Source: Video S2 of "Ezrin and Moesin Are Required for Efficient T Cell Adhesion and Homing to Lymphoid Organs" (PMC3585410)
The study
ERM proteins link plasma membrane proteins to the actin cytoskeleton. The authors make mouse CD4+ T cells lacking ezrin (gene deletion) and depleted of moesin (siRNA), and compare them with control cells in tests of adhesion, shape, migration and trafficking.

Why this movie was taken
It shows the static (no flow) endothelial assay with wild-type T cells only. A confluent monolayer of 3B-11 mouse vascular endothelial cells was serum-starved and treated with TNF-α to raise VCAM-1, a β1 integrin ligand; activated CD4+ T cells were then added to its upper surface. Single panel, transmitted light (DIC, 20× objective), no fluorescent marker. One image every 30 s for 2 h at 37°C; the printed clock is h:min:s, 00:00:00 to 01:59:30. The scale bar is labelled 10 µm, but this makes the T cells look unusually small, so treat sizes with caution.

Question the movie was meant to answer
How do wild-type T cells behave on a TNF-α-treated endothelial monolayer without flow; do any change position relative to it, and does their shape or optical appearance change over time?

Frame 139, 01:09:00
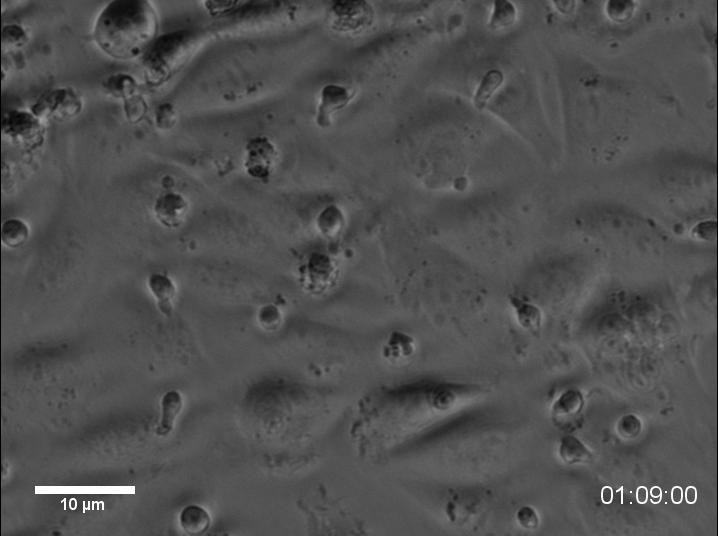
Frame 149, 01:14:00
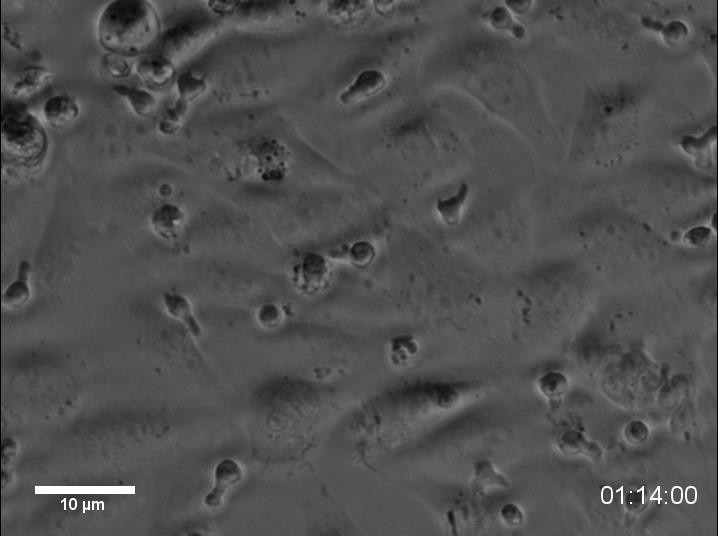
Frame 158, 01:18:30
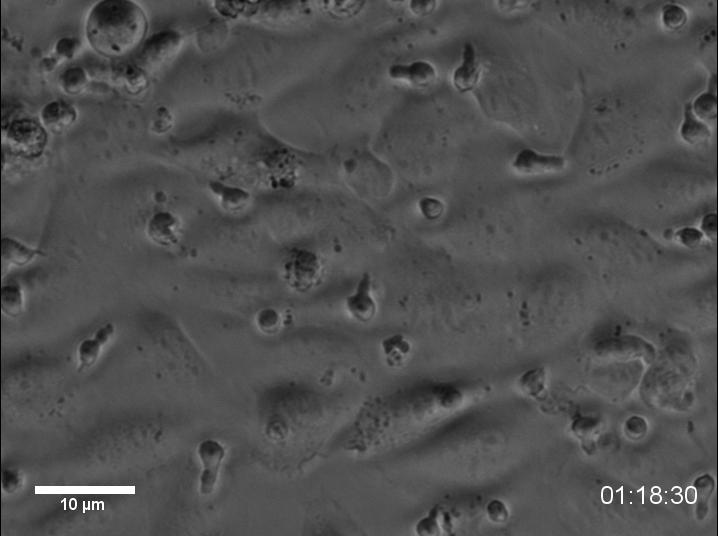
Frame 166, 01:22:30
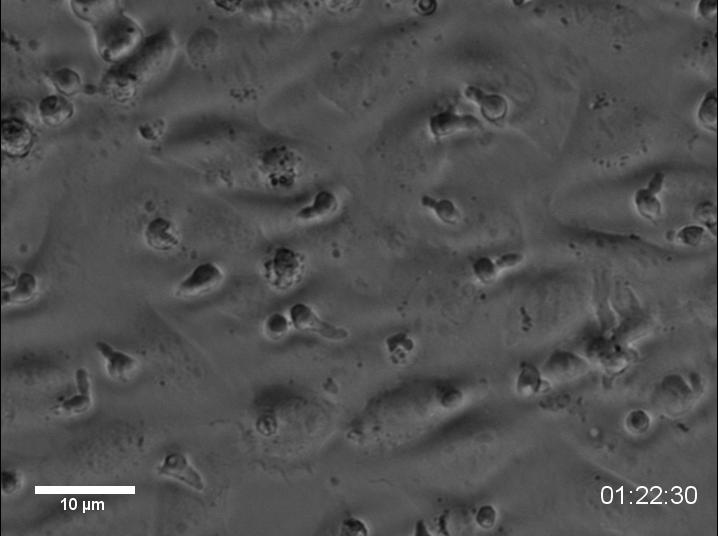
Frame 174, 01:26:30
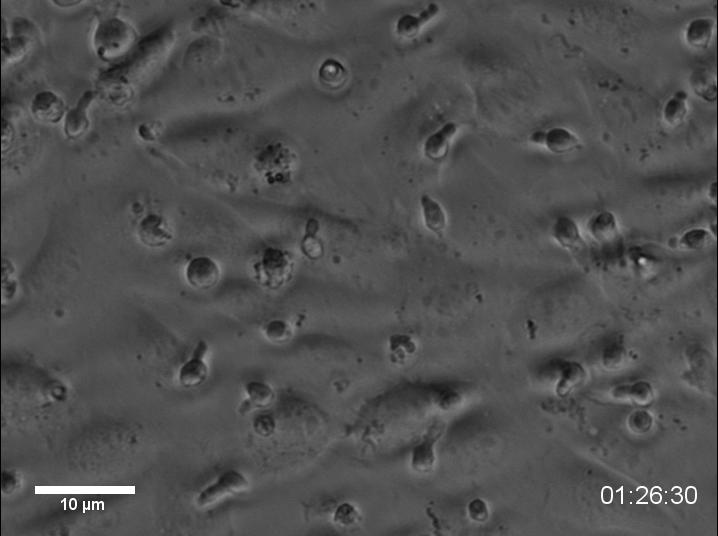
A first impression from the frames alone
Crowded T cells below seem confined to one endothelial footprint, then leave almost together. Frames: ringed, smooth outlines stay largely within one endothelial cell's footprint for tens of minutes (one oval slips out at 00:53:00 and returns). From about 01:20:00 the mass breaks up and pale fingers and bodies leave on separate paths within a few minutes while the endothelial cell crumples. Inference: adhesion of the endothelial margins to the substrate could pen the T cells in, with release when crowding or actomyosin contraction opens that seal. The alternative is that endothelial contraction alone pushes them out. Near-simultaneous release is not expected of independently wandering cells.

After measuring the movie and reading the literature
T cells gather under one cell, then scatter
In one event, about six T cells slipped one after another under the same blood-vessel lining cell and stayed mostly beneath it for up to about 70 minutes, and then at least three of them left within about two minutes as that lining cell folded up.

The proposed cause, an adhesion seal opened by crowding or contraction, cannot be tested here: nothing is labelled in this movie. The part that could be checked, whether T cells are generally held under one endothelial cell, came out against it. In Video S3, 2 of 2 arrowed T cells below the endothelium move on, the wild-type one about 93 px (nearly five cell diameters) in 9.5 minutes and the ERM-deficient one about 250 px in 18 minutes. S3 is under flow, so it is an imperfect comparison.

The event itself is real. Two T cells lose their halo at 8-10 minutes and slide under one granular endothelial cell. A third crosses at about 29 minutes, 100 px away, and joins within 4 minutes. About three more disappear into the mass by 63 minutes. Halo loss is the paper's own sign of crossing. The total of about six is by eye.

The pool stays for about 70 minutes, yet leaks: ovals leave and return at least three times. This fits a preferred pocket, not a sealed pen. Elsewhere a single flat body also stays beneath one endothelial cell for several minutes, so staying does not require crowding.

Folding then thickens, and a margin line disappears at about 76 minutes. At 81-82 minutes at least three of about six bodies leave, two upward and one or two to the right, within about 2 minutes; others remain. Masked motion begins climbing above and to the right at frames 162-164, but the right zone had an earlier peak and the control rises later. Independent exits would give such a burst in about 0.3-2.7% of runs for mean stays of 50-75 minutes, or up to 6.9% for 30 minutes, and the burst was picked after the fact. A shared cause is likely, and retraction of the common roof is enough. Two refractile cells then appear on the next ridge in one 30 s step, a probable return to the top.

The source paper scores crossing only; its relevant passages and Figure 6 do not mention this. The nearest work, PMC5810271, shows T cells beneath endothelium steered by focal adhesions they partly loosen; PMC8167051 shows neutrophils apparently trapped by them. What remains new is one example of a long-lived pool under one cell with a clustered exit. I score it as a new case of a known kind. Labelled T cells over adhesion-labelled endothelium, comparing lightly and heavily loaded cells, would decide the cause.

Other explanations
1. Endothelial retraction or injury alone frees or ejects the cells (30%). For: folding and margin loss precede exit; the cell ends as a compact dark body. Against: the bodies leave as elongated, self-moving shapes under neighbouring territory. This cannot be separated from release by crowding with one event.
2. Attraction by chemokine or T cell-T cell adhesion (15%). For: cells from two or three sides head for the same site and excursions return. Against: it does not itself explain the burst. The endothelial line is stated to lack beta-2 ligands, but T cell-T cell binding was not tested.
3. Independent wandering with a chance burst (under 5%): see the null runs.
4. Optical misreading, such as vacuoles or one cell counted repeatedly (under 5%). Against: three entries are followed with halo loss and separate bodies leave. The total of six could be off.

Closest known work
PMC5810271 (Lee 2018; opened), the nearest: T cells under mouse endothelium crawl flattened between focal adhesions that act as barriers, share pathways, deform the endothelial cell and transiently weaken adhesions (9 of 50 detached). Same: flattened T cells whose path is set by adhesions. Differs: shared tracks, not a pool under one cell released as a burst.
PMC8167051 (Arts 2021; opened): neutrophils appear trapped by surrounding focal adhesions, with small net displacement, and prefer endothelial cells with fewer adhesions. Same: confinement and choice of endothelial cell. Differs: neutrophils, adhesions intact, no group burst in the passages read.
PMC9827561 (opened in part): hotspots where repeated crossings cluster. Differs: crossing, not later retention.
PMC12523990 (abstract only): reverse crossing of monocytes. Differs: cell type, no group exit.
Left as new: one example of an hour-long multi-cell pool beneath one endothelial cell ending in a clustered exit.

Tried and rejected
- Motion centroid and radius: threshold too permissive, uninformative; not used.
- Footprint texture: rises from about 1 to 5-7, but control boxes also rise when apical cells pass; only supportive.
- First automatic track of the S3 wild-type cell jumped between objects; replaced by a stricter one checked against images, which goes against general confinement.
- A ringed bright cell at frames 164-168 near (610,370) looked like an exit but is an apical cell arriving from below-left; excluded.
- Search for a second pool: edge clusters are cut by the frame; central sites show single flat bodies only. The one at frames 70-85 stays under one endothelial cell alone, which weakens crowding as a need for staying.
- A sealed pen: rejected by the third entry, the excursions and S3.

